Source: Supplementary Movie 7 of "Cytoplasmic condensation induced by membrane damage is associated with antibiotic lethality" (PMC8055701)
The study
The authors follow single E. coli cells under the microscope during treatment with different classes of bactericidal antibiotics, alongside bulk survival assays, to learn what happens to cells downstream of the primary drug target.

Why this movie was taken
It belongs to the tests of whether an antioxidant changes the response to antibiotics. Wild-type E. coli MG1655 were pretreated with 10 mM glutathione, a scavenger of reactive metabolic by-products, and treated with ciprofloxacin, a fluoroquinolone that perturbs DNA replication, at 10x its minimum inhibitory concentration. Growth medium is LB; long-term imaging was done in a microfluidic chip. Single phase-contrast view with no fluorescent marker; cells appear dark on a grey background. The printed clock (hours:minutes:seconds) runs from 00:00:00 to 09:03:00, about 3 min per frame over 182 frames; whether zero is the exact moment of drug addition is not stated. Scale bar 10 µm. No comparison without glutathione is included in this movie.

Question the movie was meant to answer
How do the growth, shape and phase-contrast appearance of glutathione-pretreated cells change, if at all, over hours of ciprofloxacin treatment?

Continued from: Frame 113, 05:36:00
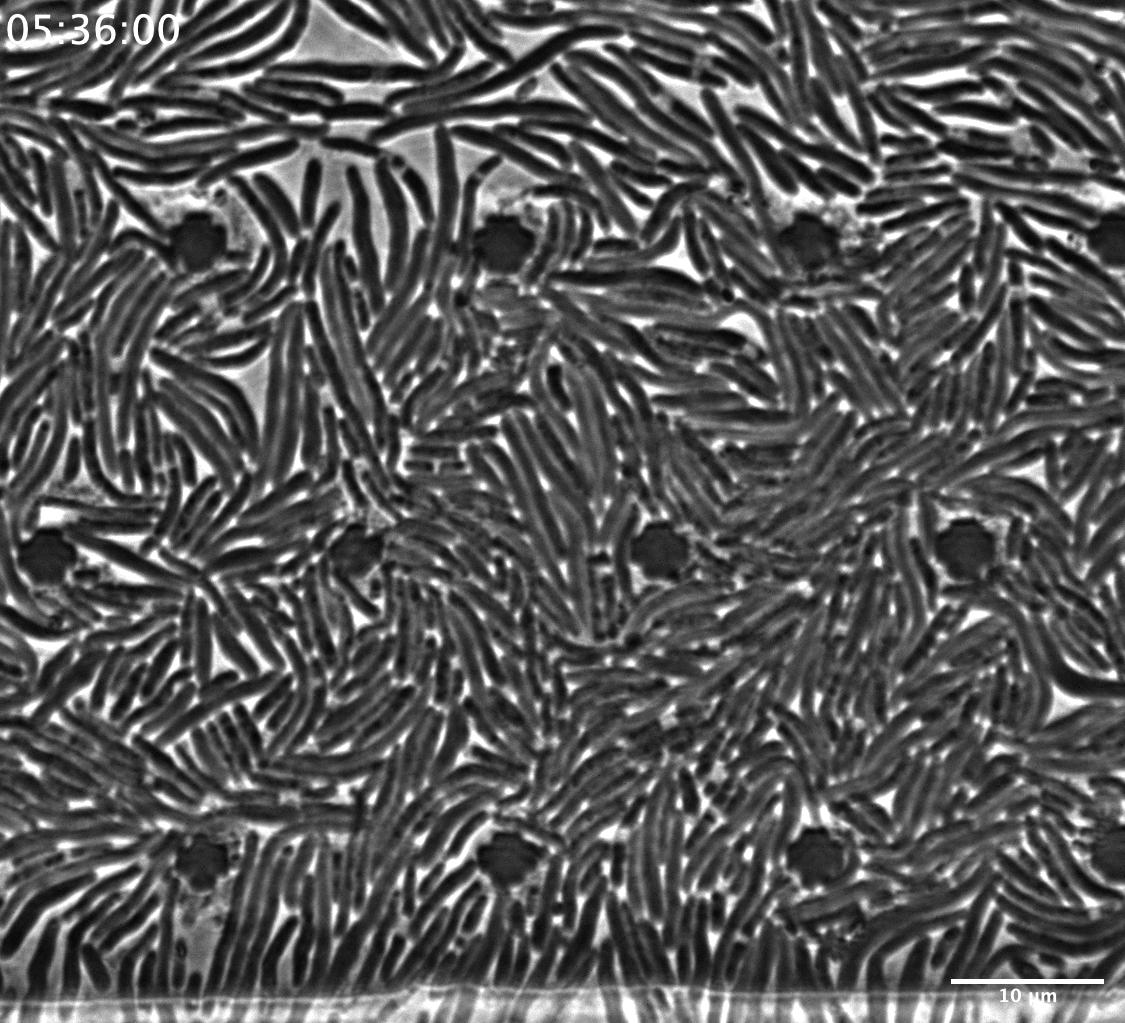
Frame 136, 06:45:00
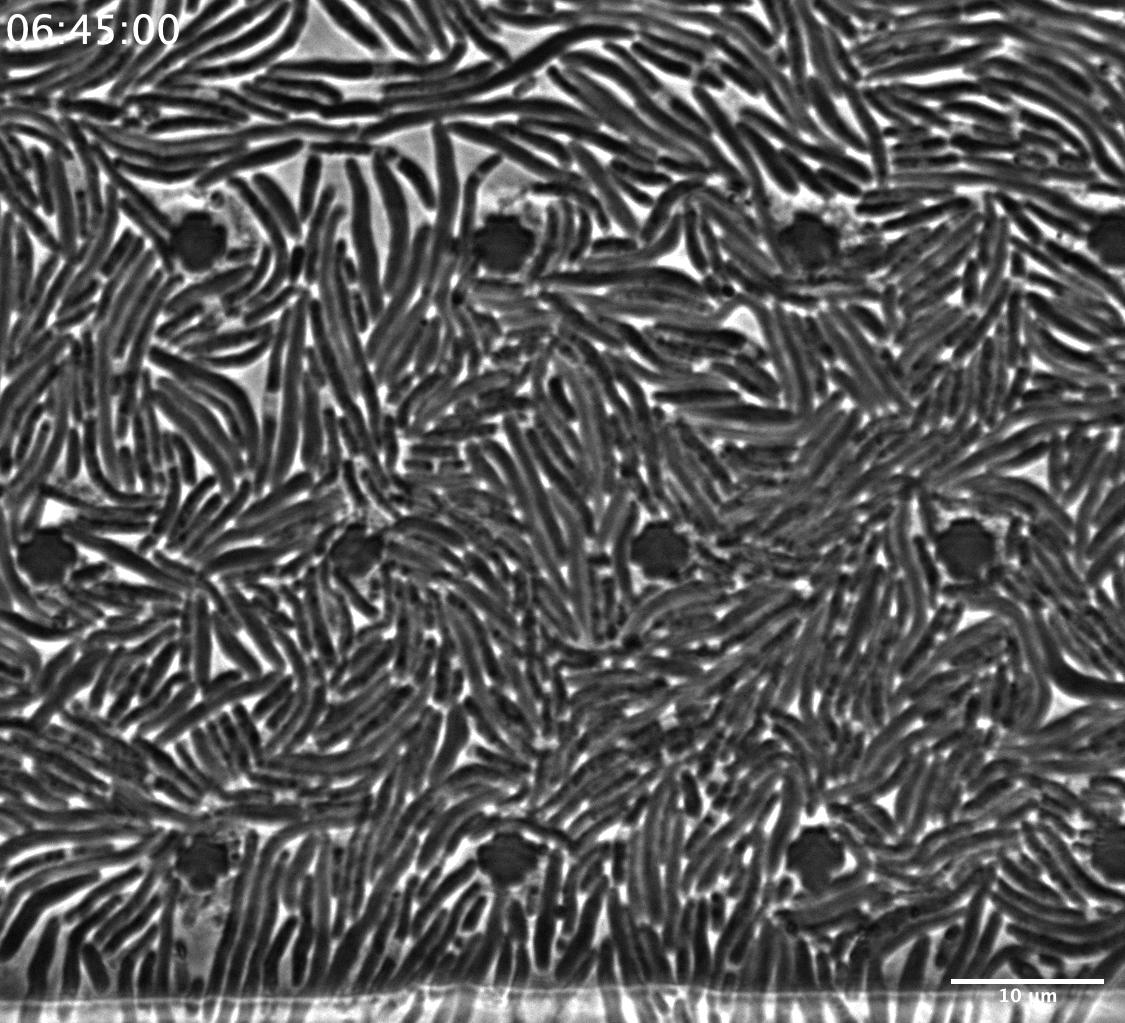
Cells keep failing one at a time, and the survivors of this process go on growing slowly. Beside the left-hand triangular gap, a filament that is evenly dark at 06:00 has by 06:03 a pale stretch about 1.5 µm long part-way along it, with darker, blunt-ended cytoplasm on either side. The outline stays rod-shaped, so the wall holds while the contents contract, probably because the membrane has given way. More rods below the upper-left pillar are split into dark segments; nucleoid changes or late septa remain possible in those that changed unseen.

Between the upper-left pillars, the exposed smooth rod lengthens again, from about 9.7 to 10.5 µm, and thickens slightly, while the short rod in the same gap keeps its length and becomes narrower. In the left-hand open area, a body that was under 2 µm at two hours grows from about 3.0 to 3.7 µm. These cells still insert wall after nearly seven hours, so arrest is not universal.

Near the upper-right edge, rods slide together and close a pale space, mostly by about 06:12, and the cells there now look speckled. Some may have been damaged before moving in. Many other cells stay evenly dark and no sudden wave of lysis appears, but dark contents alone do not show that a cell is viable.

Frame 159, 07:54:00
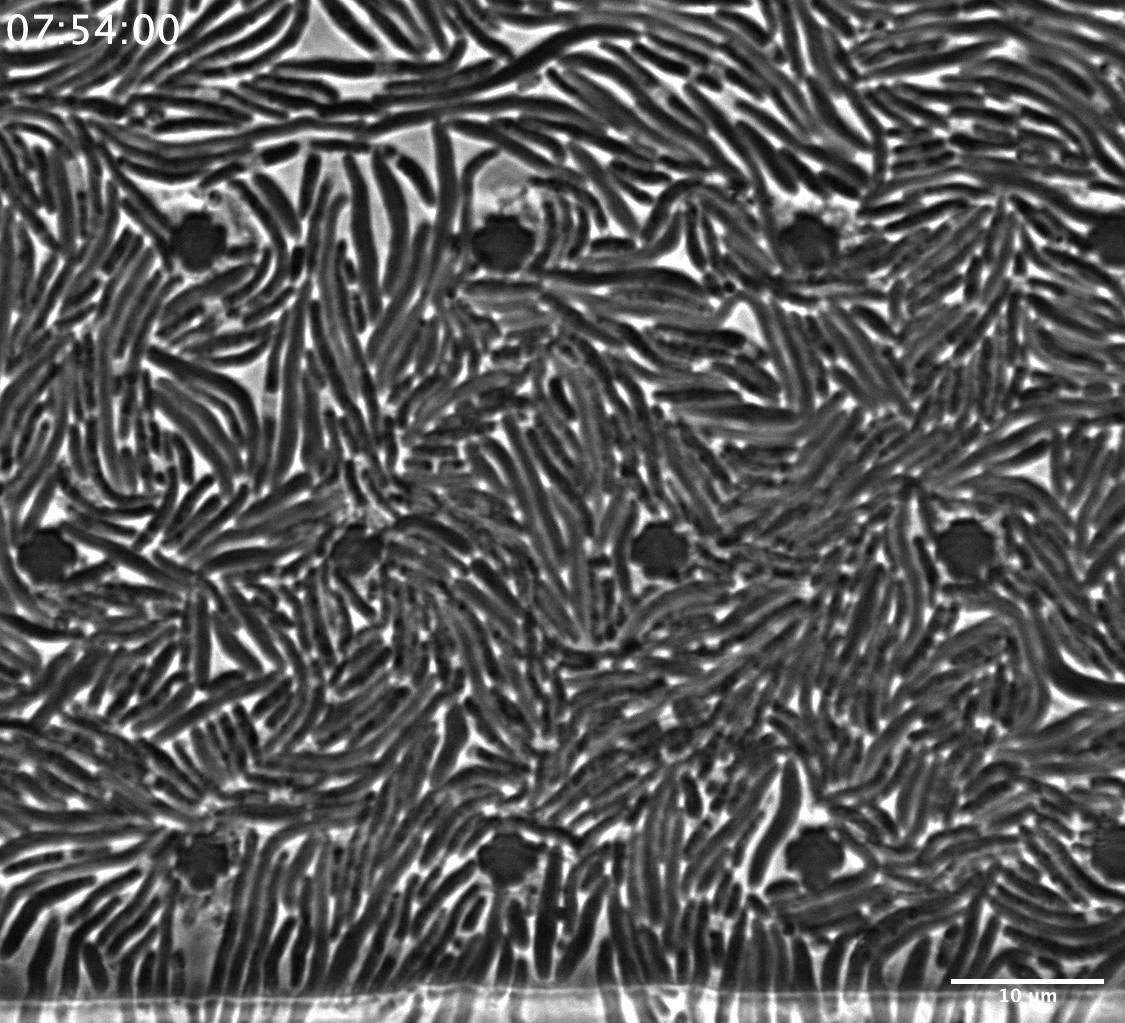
Growth is now very slow in most cells, but both late growth and late collapse are still visible in individuals. Near the upper-left pillar, a filament that is evenly dark at 07:45 has broken by 07:48 into two dark stretches with a pale gap between them, the same abrupt loss of continuous cytoplasm seen in other cells. In the gap to its right, the smooth rod gains only about 2% in length, to 10.7 µm, and widens by about 5%. Segmented, speckled cells in the lower centre change little further, so the collapsed state appears to be an end point.

Beside the lower-right pillar, a rod hemmed in by neighbours becomes exposed from about 07:00, and a pale gap along its flank is distinct by 07:18 and persists. It is smooth-sided, and its width rises from about 0.9 to nearly 1.1 µm by the end of the interval. Part of this may come from the halo of a newly exposed cell, but slow widening of a still-turgid filament is also likely, since other smooth rods thicken without being uncovered.

Rods beside the far-left pillar swing and close a pale space, while another opens above the upper-middle pillar. Residual growth, relaxation of packing or flow could cause these shifts. Evenly dark cells remain, but their viability is unknown.

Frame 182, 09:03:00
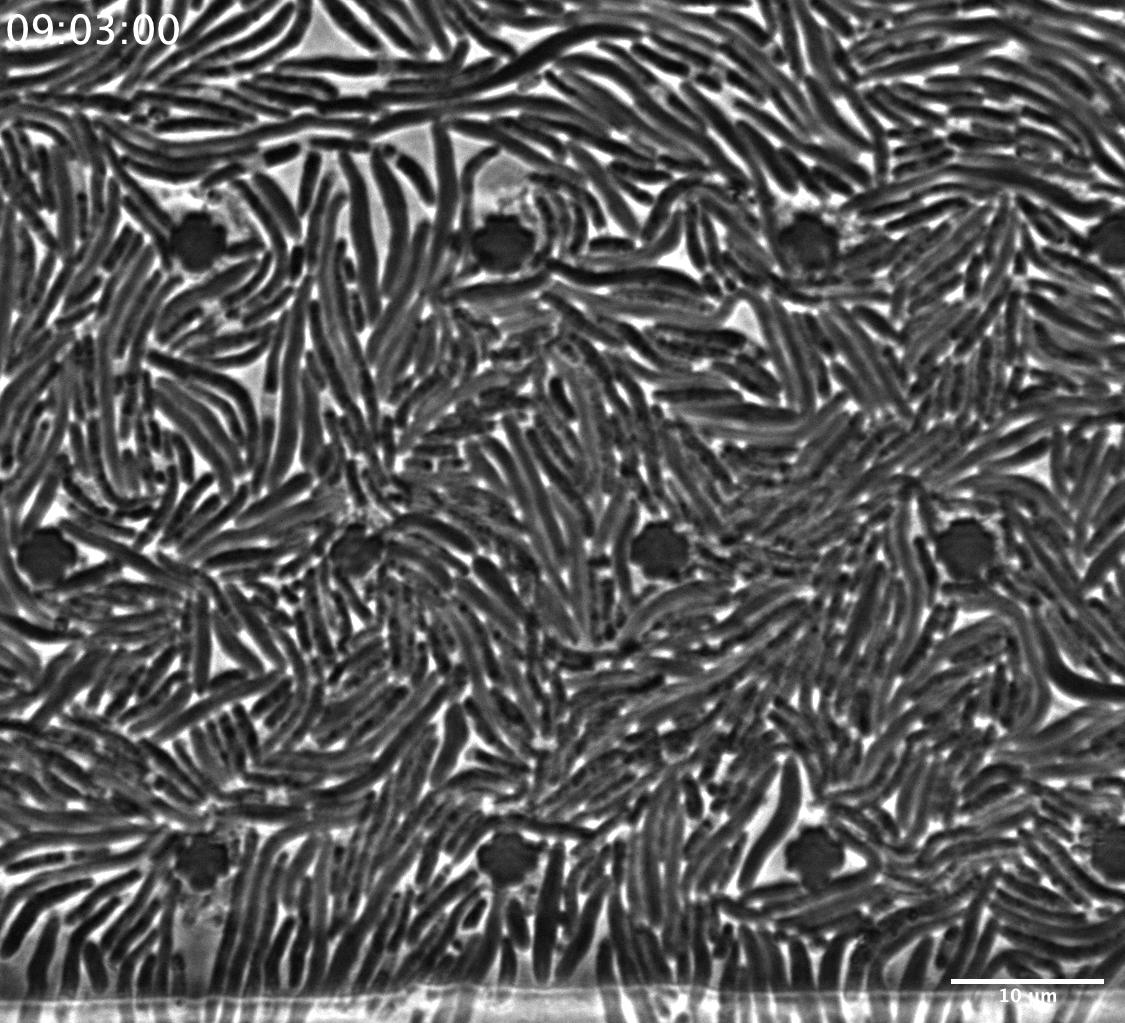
The population ends the movie mostly arrested but not wholly so: most cells keep their walls and outlines without a late wave of lysis, and a subset of smooth filaments still enlarges very slowly. The exposed rod between the upper-left pillars reaches about 11 µm, up a few percent in 69 minutes, and widens from about 1.09 to 1.14 µm. The exposed rod beside the lower-right pillar also gains a few percent in length and width, on a flank that had already been uncovered. By contrast, the short rod in the same upper-left gap neither grows nor thickens. Slow enlargement implies that some cells still keep turgor and make wall after nine hours.

Cells that have lost uniform cytoplasm mostly stay as they are. A curved rod above and to the right of the far-left pillar looks more speckled, while the speckled lower centre changes little. Below the upper-middle pillar and near the upper-right edge, dark rods come into clearer view as neighbours shift, through residual growth, relaxed packing or flow.

Elongation has outlasted division by hours, consistent with SOS-linked filamentation, and has then stopped in most cells but not all, probably through biosynthetic or membrane failure at different times. Many glutathione-pretreated cells remain dense, but this movie cannot show whether they survive or whether glutathione preserved them.

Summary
These E. coli elongate by inserting side wall and divide through FtsZ-built septa. Ciprofloxacin turns gyrase and topoisomerase IV into DNA-cutting enzymes and so induces the SOS response (PMC2826370); SulA, made in that response, blocks FtsZ while growth continues. Here, short, constricted cells at 00:00 kept dividing and filled much of the field. From about 01:09 new septa became scarce, and by 01:27–02:42 most rods were lengthening without dividing: one followed rod went from about 5 µm at 00:51 to 9 µm at 02:03, and another from 8.3 to 10.7 µm between 02:03 and 03:09. Elongation slowed from about 01:45. From about 03:00 single cells lost their uniform cytoplasm abruptly: a dark filament acquired a pale gap within one 3-minute frame, as at 03:36–03:39, 04:12–04:15, 04:51–04:54, 06:00–06:03 and 07:45–07:48. By 09:03 many cells were banded or speckled. No synchronous wave of lysis occurred. Other filaments stayed smooth and kept growing slowly; one went from 8 µm at 03:42 to 11 µm at 09:03 and widened from about 0.9 to 1.1 µm.

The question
The movie answers partly. Under ciprofloxacin, glutathione-pretreated cells first proliferated (00:00 to about 01:00), then filamented, then slowed and diverged. In appearance, many went from evenly dark to banded or speckled, each in a sudden step at its own time, while others stayed smooth and dense, lengthening and widening. The same broad sequence of filamentation and then banding is seen in the study's ciprofloxacin movie without glutathione (Supplementary Movie 2), so glutathione did not abolish either. That movie has longer filaments in its sparse areas and differs in cell density and frame interval, so rates and fractions cannot be compared, and a partial effect cannot be excluded. Survival, SOS induction, reactive by-products and membrane leakage are not shown.

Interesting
First, loss of uniform cytoplasm is fast and asynchronous. It takes minutes in one cell but is spread over six hours in the population, as if each cell crosses a threshold. The remaining dark blocks sit inside an intact-looking rod outline, which suggests membrane failure and cytoplasmic contraction inside a sound wall. I am confident of the timing in the exposed cells, less of the cause. Cytoplasmic and periplasmic fluorescent proteins, a membrane-potential dye and propidium iodide would give the order of events.

Second, neighbours diverge. In one gap between the upper-left pillars, a smooth rod widened by about a quarter while a short rod beside it narrowed by about a fifth. Halos affect such widths, but these cells share their surroundings, so the difference is probably cellular: damage, repair or turgor. SOS reporters followed by drug washout would test which recover.

Third, some cells wake late. A body that stayed near 2 µm for two hours grew to about 5 µm between 02:21 and 05:00, and another in the left-hand open area doubled from under 2 µm by 06:45, while older filaments slowed. The growth is clear; whether these cells were dormant, and whether late growth protects or kills them under ciprofloxacin, is unknown. It does argue against field-wide nutrient exhaustion. Lineage tracking at lower density, with regrowth after washout, would show their fate.

